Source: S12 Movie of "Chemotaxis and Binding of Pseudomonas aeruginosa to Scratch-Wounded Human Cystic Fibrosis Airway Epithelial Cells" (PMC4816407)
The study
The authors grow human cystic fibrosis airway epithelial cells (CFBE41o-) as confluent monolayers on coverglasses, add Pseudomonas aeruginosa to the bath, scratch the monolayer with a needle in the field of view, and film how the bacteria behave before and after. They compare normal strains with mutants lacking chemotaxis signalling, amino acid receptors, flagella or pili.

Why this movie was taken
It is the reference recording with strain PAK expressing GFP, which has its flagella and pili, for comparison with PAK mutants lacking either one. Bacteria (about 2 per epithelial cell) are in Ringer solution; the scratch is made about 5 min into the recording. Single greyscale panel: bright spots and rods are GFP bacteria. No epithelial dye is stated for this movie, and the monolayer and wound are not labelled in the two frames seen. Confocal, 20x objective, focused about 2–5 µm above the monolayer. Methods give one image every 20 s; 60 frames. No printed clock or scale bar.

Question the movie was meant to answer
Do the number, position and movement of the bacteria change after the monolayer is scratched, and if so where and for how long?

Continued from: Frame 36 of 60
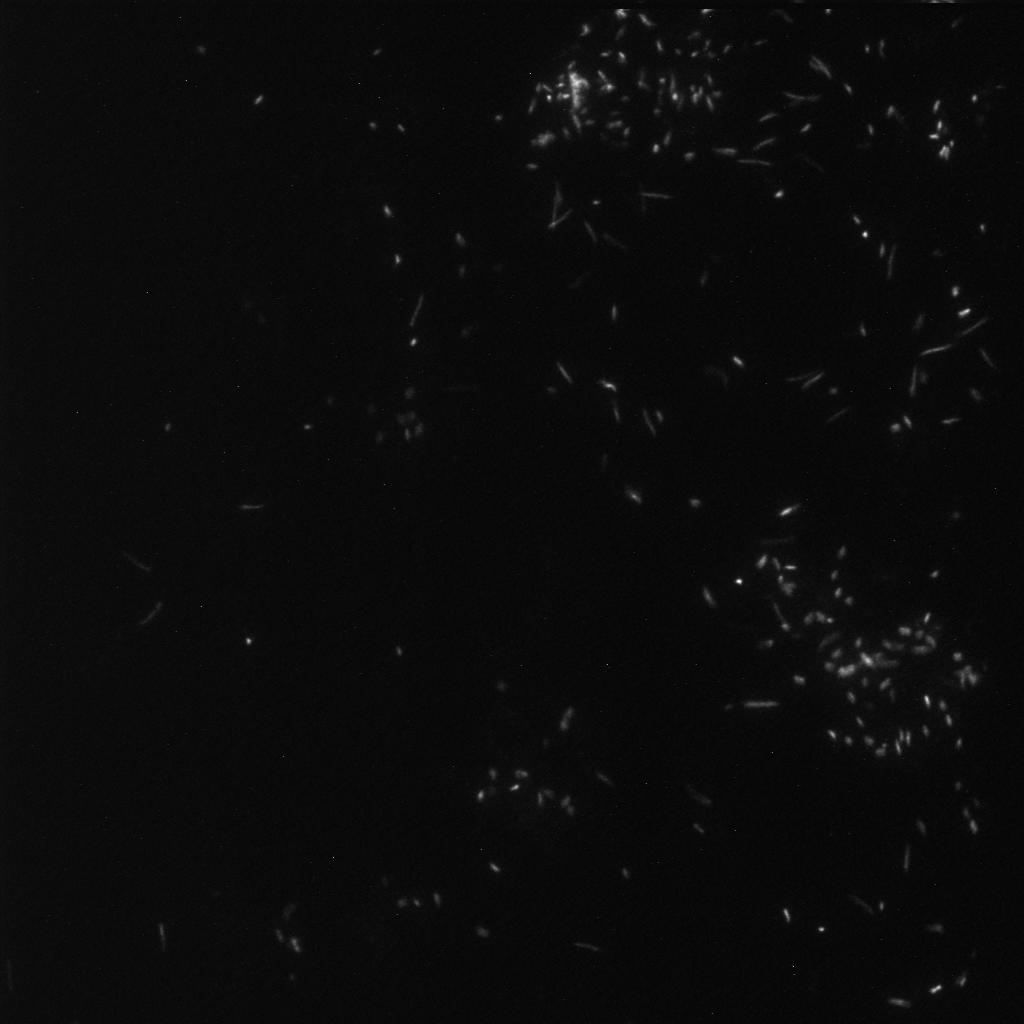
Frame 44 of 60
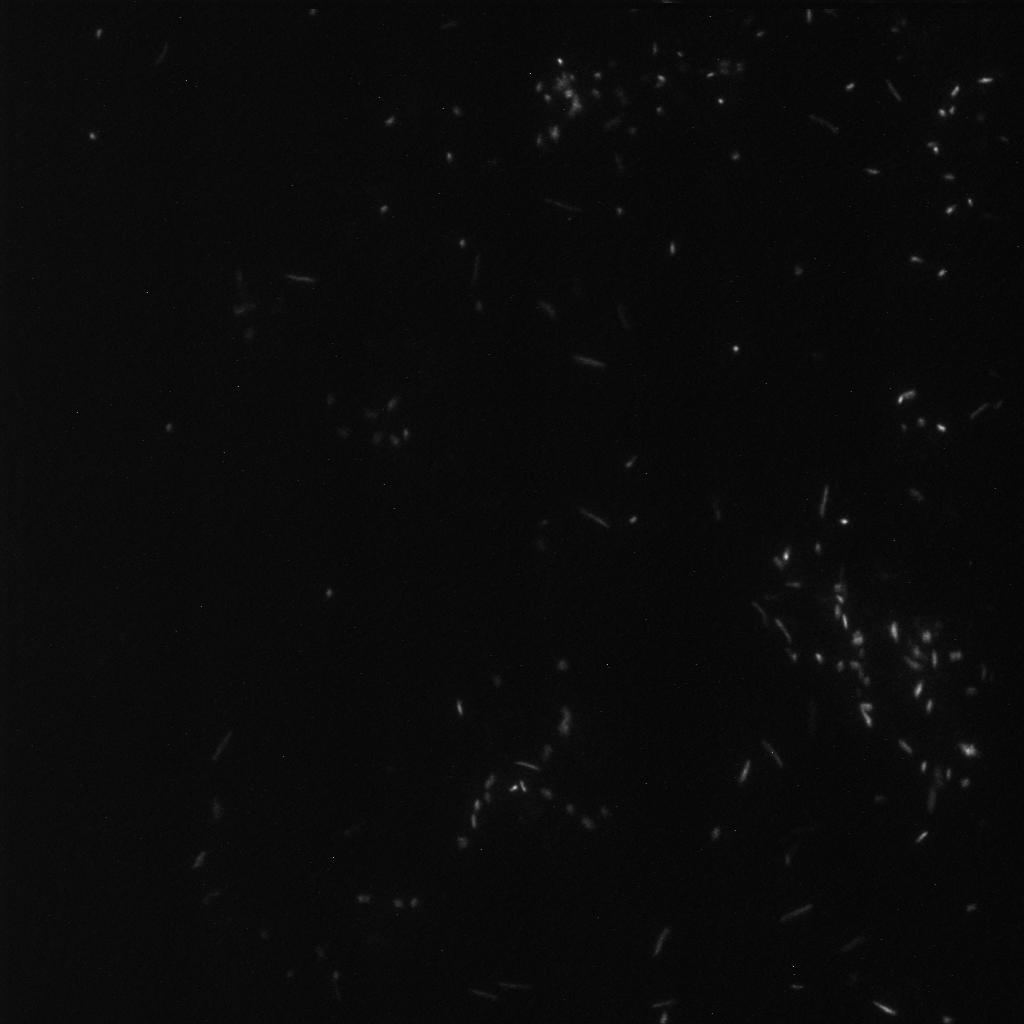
The PAK response is fading but has not ended. By about 860 s, some ten minutes after the presumed scratch, roughly 150 bacteria remain in focus, still about ten times the pre-wound number. The largest swarm falls to a few dozen cells, and even its knot is smaller and dimmer, so the source beneath is probably nearly exhausted or its gradient has flattened. The second patch thins more slowly; its cells bunch, then string out into loose lines. Because those lines change between images, they more likely reflect shifting swimmers than bacteria fixed along a wound edge.

The arc site hardly declines and now outlines an arch of mostly compact cells, so its source probably leaks longer than I inferred. Fixed cells make up a growing share as swimmers leave: nearly twenty more positions than chance predicts are still occupied after 160 s, spread over the large swarm, the second patch, the arc and the small row nearby. This supports attachment at several sites, though single bodies could be replacements or damaged epithelial material. Their number has not grown as the swarms disperse, so no broad attachment is replacing the swimmers. The anchored cell on the sparse flank has not moved.

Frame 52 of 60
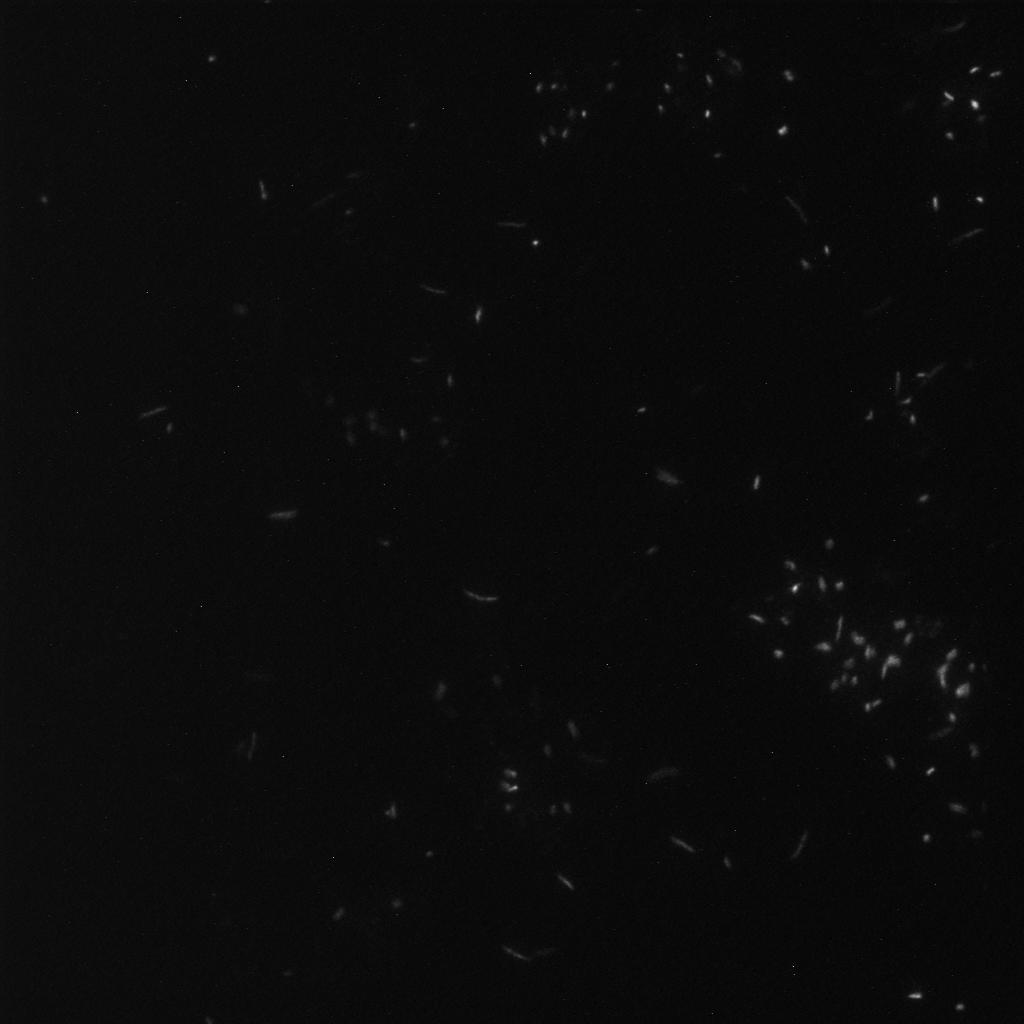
The strongest early PAK attraction has nearly ended, while the second patch outlasts it. The first swarm's knot is still visible near 880 s but loosens by about 920–940 s, and by 1020 s only about twenty separate cells remain there. Its source has probably stopped sustaining a steep gradient, so swimmers no longer keep turning back.

The second patch still holds around forty bacteria. Most of them bunch and spread between images with little downward trend, so this is mainly a dynamic crowd over a source that is probably still leaking. Overall, roughly 120 cells stay in focus, well above the pre-wound number.

The arc has now lost about half its cells, yet several of its compact bodies hold their positions. At the old swarm about seven match their places 160 s earlier, and across the field about twenty more do so than chance predicts. What remains where the swarm stood is therefore partly attached cells left behind as the swimmers dispersed, although replacement cannot be excluded for any one of them. The anchored cell on the sparse flank remains fixed.

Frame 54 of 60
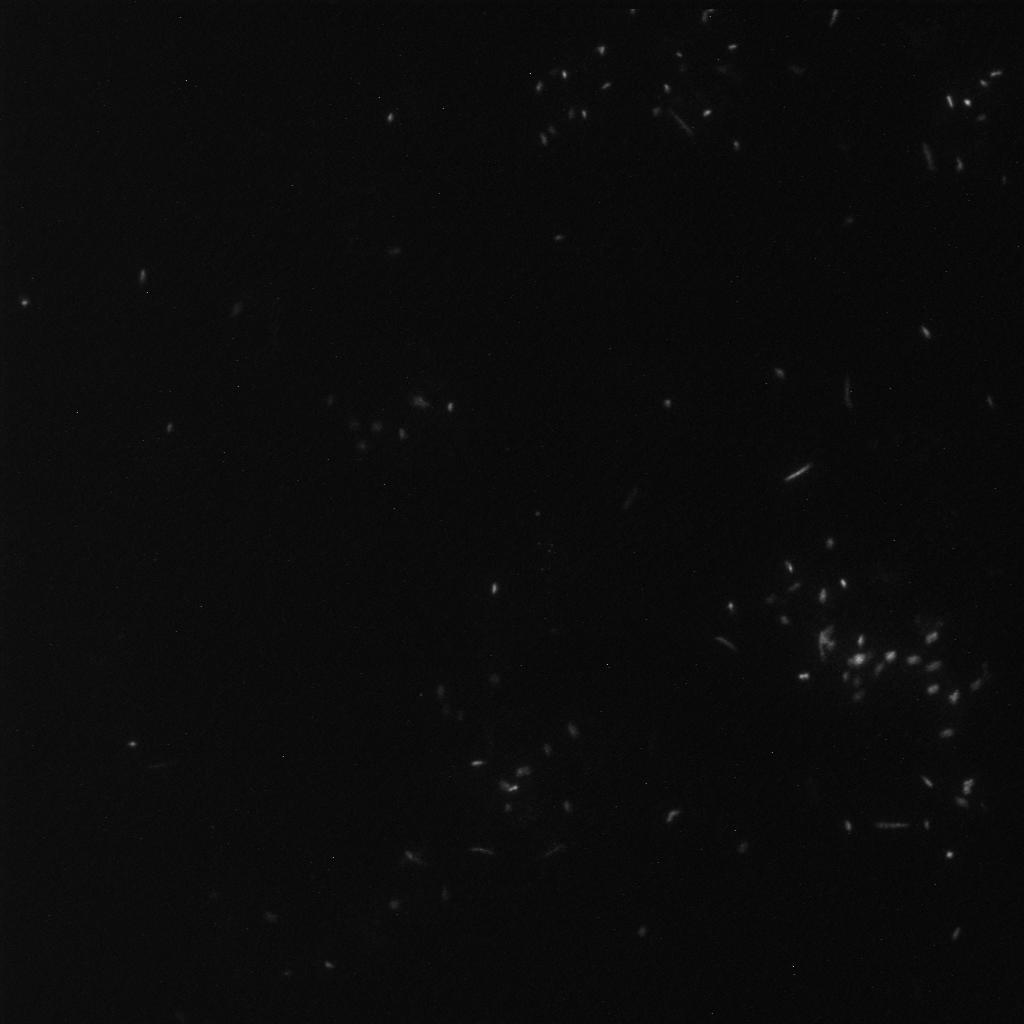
The PAK cells are sorting into a fast-exchanging majority and a large minority that stays put, while the remaining attraction holds at the second patch. Over these 40 s that patch keeps roughly 30–40 bacteria and its interior is rearranged in each image, so a source there is probably still leaking and turning swimmers back. Along its edge, about ten cells hold their positions through successive images.

About nine bodies where the first swarm stood and four at the arc also stay put. In all, nearly forty of the bodies in focus keep their places in all three images, where a few would by chance, which strengthens the case for attachment. In other work, pili dominate binding to the apical surface of polarized airway cells and flagella to heparan sulfate on the basolateral surface (PMC3320588). Wounding could expose both kinds of site, so either appendage could be the anchor here, and some bodies may be cell debris.

A cluster of about seven cells beside the second patch breaks up within 20 s, so brief gatherings need not mark a lasting source. Overall numbers dip to about a hundred.

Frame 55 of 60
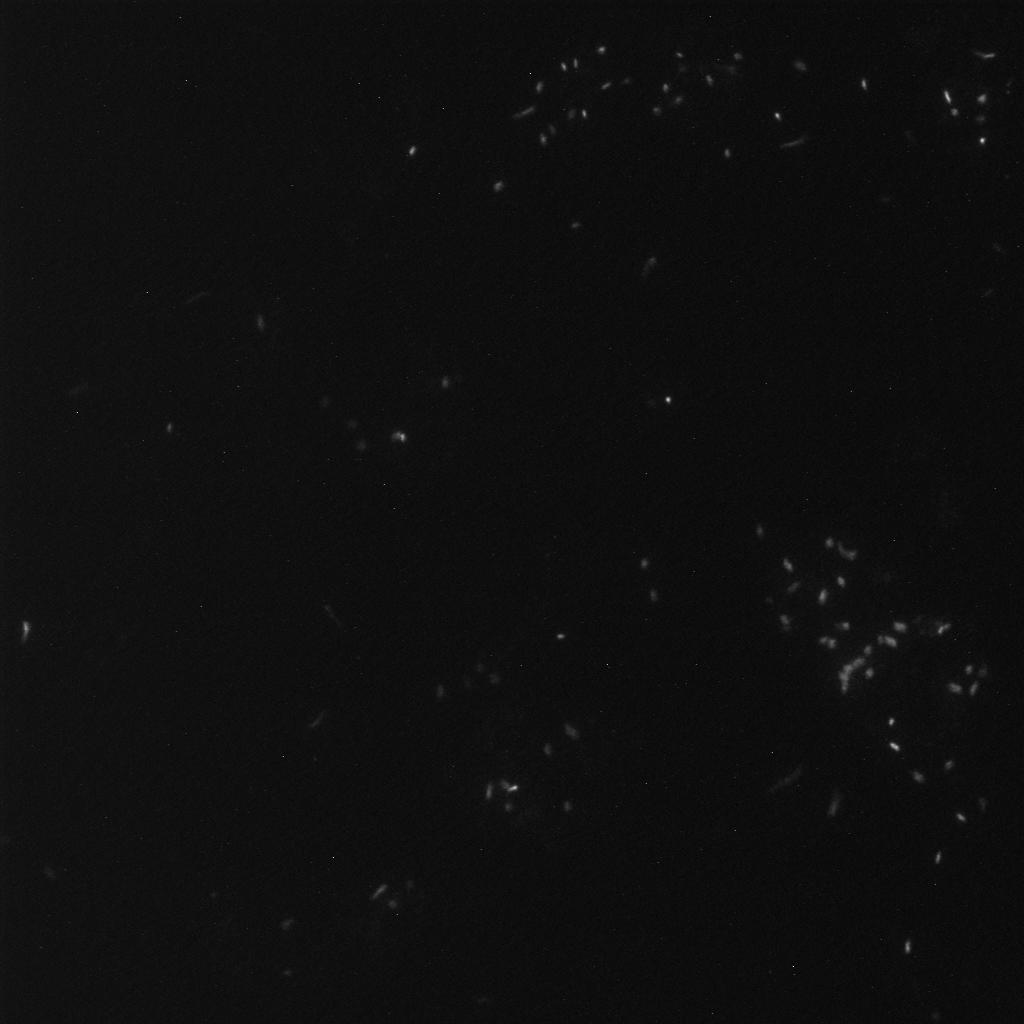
The PAK population is still divided: roughly a third of the hundred or so bodies in focus keep their positions across these 20 s, close to the share over the previous 40 s. They include about a dozen in the second patch, mostly along its inner edge, about eleven where the first swarm stood and five at the arc, as well as the anchored cell on the sparse flank. Attachment is the likeliest reason, but non-motile cells or debris would also stay still.

The rest of the second patch is reshuffled again while its number barely changes, so swimmers are probably still being turned back by a weak leak from injured cells. Several spaced bodies there give way to a short beaded string. It may be a few cells close together or one swimmer recorded along its path, and in one image it does not establish a wound edge. Overall numbers show no clear further decline.

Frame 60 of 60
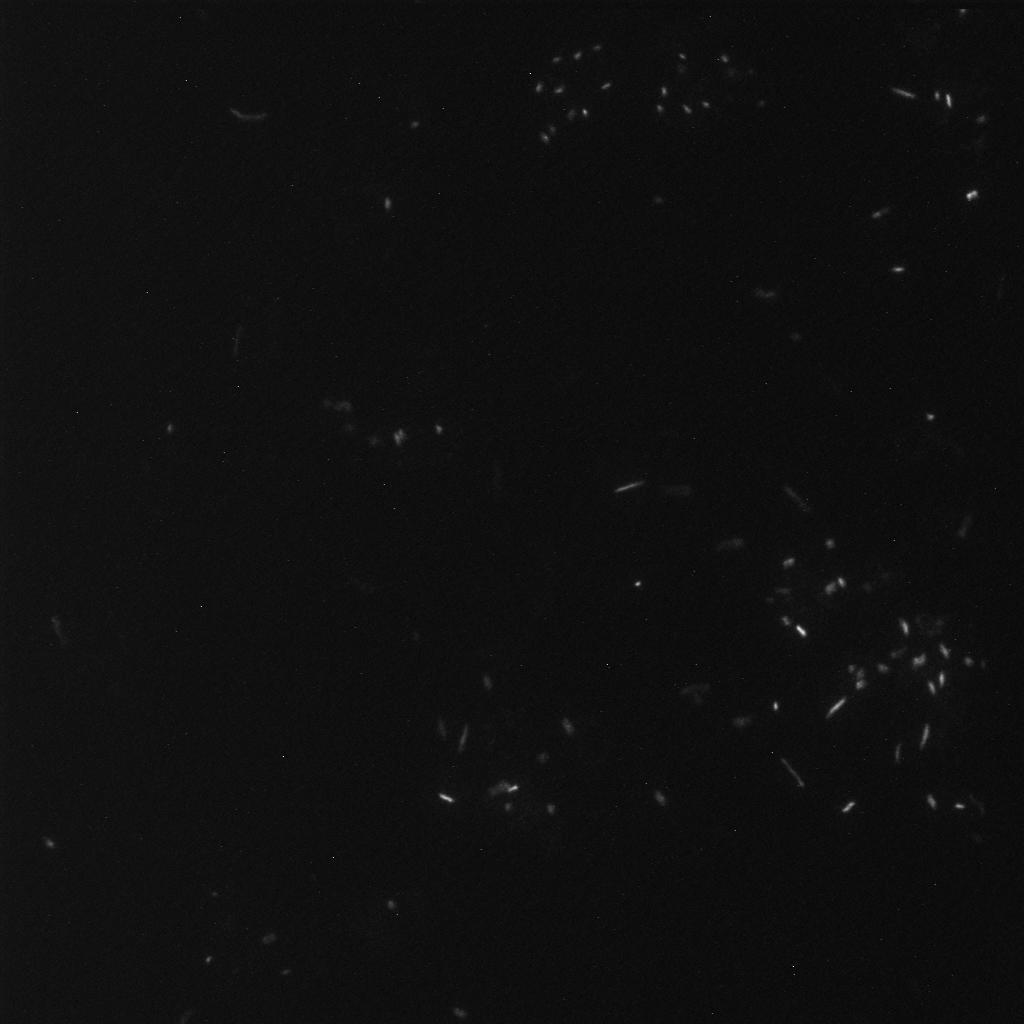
The PAK response ends in two parts: swimmers still crowd the second patch, while a scattered minority stays in place. The beaded string is gone by 1100 s, so it was not a wound edge. The patch pulls into a tight knot near 1140 s and loosens again by 1180 s, with about as many cells as before. This suggests swimmers briefly converging on a weak leak, with smeared cells showing that motility persists.

Over these 100 s, more than twenty bodies keep their places, about nine of them where the first swarm stood and the rest along the second patch's edge, at the arc and scattered elsewhere. At least one edge cell changes orientation from image to image almost in place, as if pivoting on a tethered pole. That favours attached bacteria over debris, though replacement remains possible and pili or the flagellum could be the tether.

About fifteen minutes after the presumed scratch, nearly a hundred bacteria remain in focus against fifteen before. The main swarm was transient, but local gathering outlasts the recording.

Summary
*Pseudomonas aeruginosa* PAK swims with its flagellum and biases its swimming toward nutrients, while an intact epithelium probably releases little to attract it. For the first 260 s, about fifteen bacteria were in focus above the monolayer; nearly all were replaced between images and three stayed fixed. Between 260 and 280 s the faint epithelial pattern was disrupted over part of the field and one fixed bacterium there vanished, probably because the scratch swept cells away. The bacteria responded a little later: about fifty were in focus by 320 s and over two hundred by 380–400 s. They concentrated at several separate sites, as chemotaxis toward material leaking from injured cells would predict, while the flank with its epithelial pattern intact stayed sparse.

The largest swarm peaked at about 440–480 s, lost half its bacteria by 700 s and was gone as a swarm by 1020 s. A second patch persisted to the end (1180 s), its swimmers repeatedly bunching and spreading. Probably the sources leaked for different times as gradients flattened. Some twenty to thirty bodies kept their places from about 500–600 s onward and are probably attached; they became a larger share, about a third, as swimmers left. Nearly a hundred bodies remained in focus.

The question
The movie answers this largely. Number changes clearly: about fifteen bacteria in frames 1–15, fifty in frame 17, two hundred by frame 20, and still several times baseline in frame 60. Position changes too, from scattered to patches that are strongest in frames 20–28. The main swarm lasts roughly ten minutes, while the second patch outlasts the recording. Movement changes from passing swimmers to crowds of returning ones plus a fixed minority, but 20 s gaps prevent tracking of swimmers. The wound edge is not visible, so location relative to it is inferred. In the companion recordings, PAK without flagella shows no gathering after wounding, whereas PAK without pili gathers strongly and then disperses. Gathering here therefore probably needs the flagellum and not pili.

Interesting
1. The second patch formed beside a mottled body that was absent at frame 14, appeared at frame 15 with the disruption of the epithelium, and is still visible in frame 60. It may be a cell torn or displaced by the needle that leaked for longer than others. Confidence is moderate, since nothing reports leakage. A membrane-impermeant DNA dye with brightfield imaging would test it.

2. The dispersed main swarm left about twenty compact cells, and around nine match positions between frames 52 and 60, some in an open ring. In the recording of PAK without pili only about six to eight bodies stay put at a similar stage, against more than twenty here. Pili may therefore hold arriving bacteria on the injured epithelium without being needed to bring them there. Confidence is low, as this compares one recording of each strain with different wounds and signal levels. Counting cells that stay through several images in replicate wounds, and after washing, would test it.

3. Gathering sites differ greatly in lifetime, and the longest-lived was not the largest. Cells may differ in leak size or membrane resealing. Confidence is moderate, since focus and flow also matter. Laser-wounding single cells in normal or low calcium, which limits resealing, and taking z-stacks would test it.

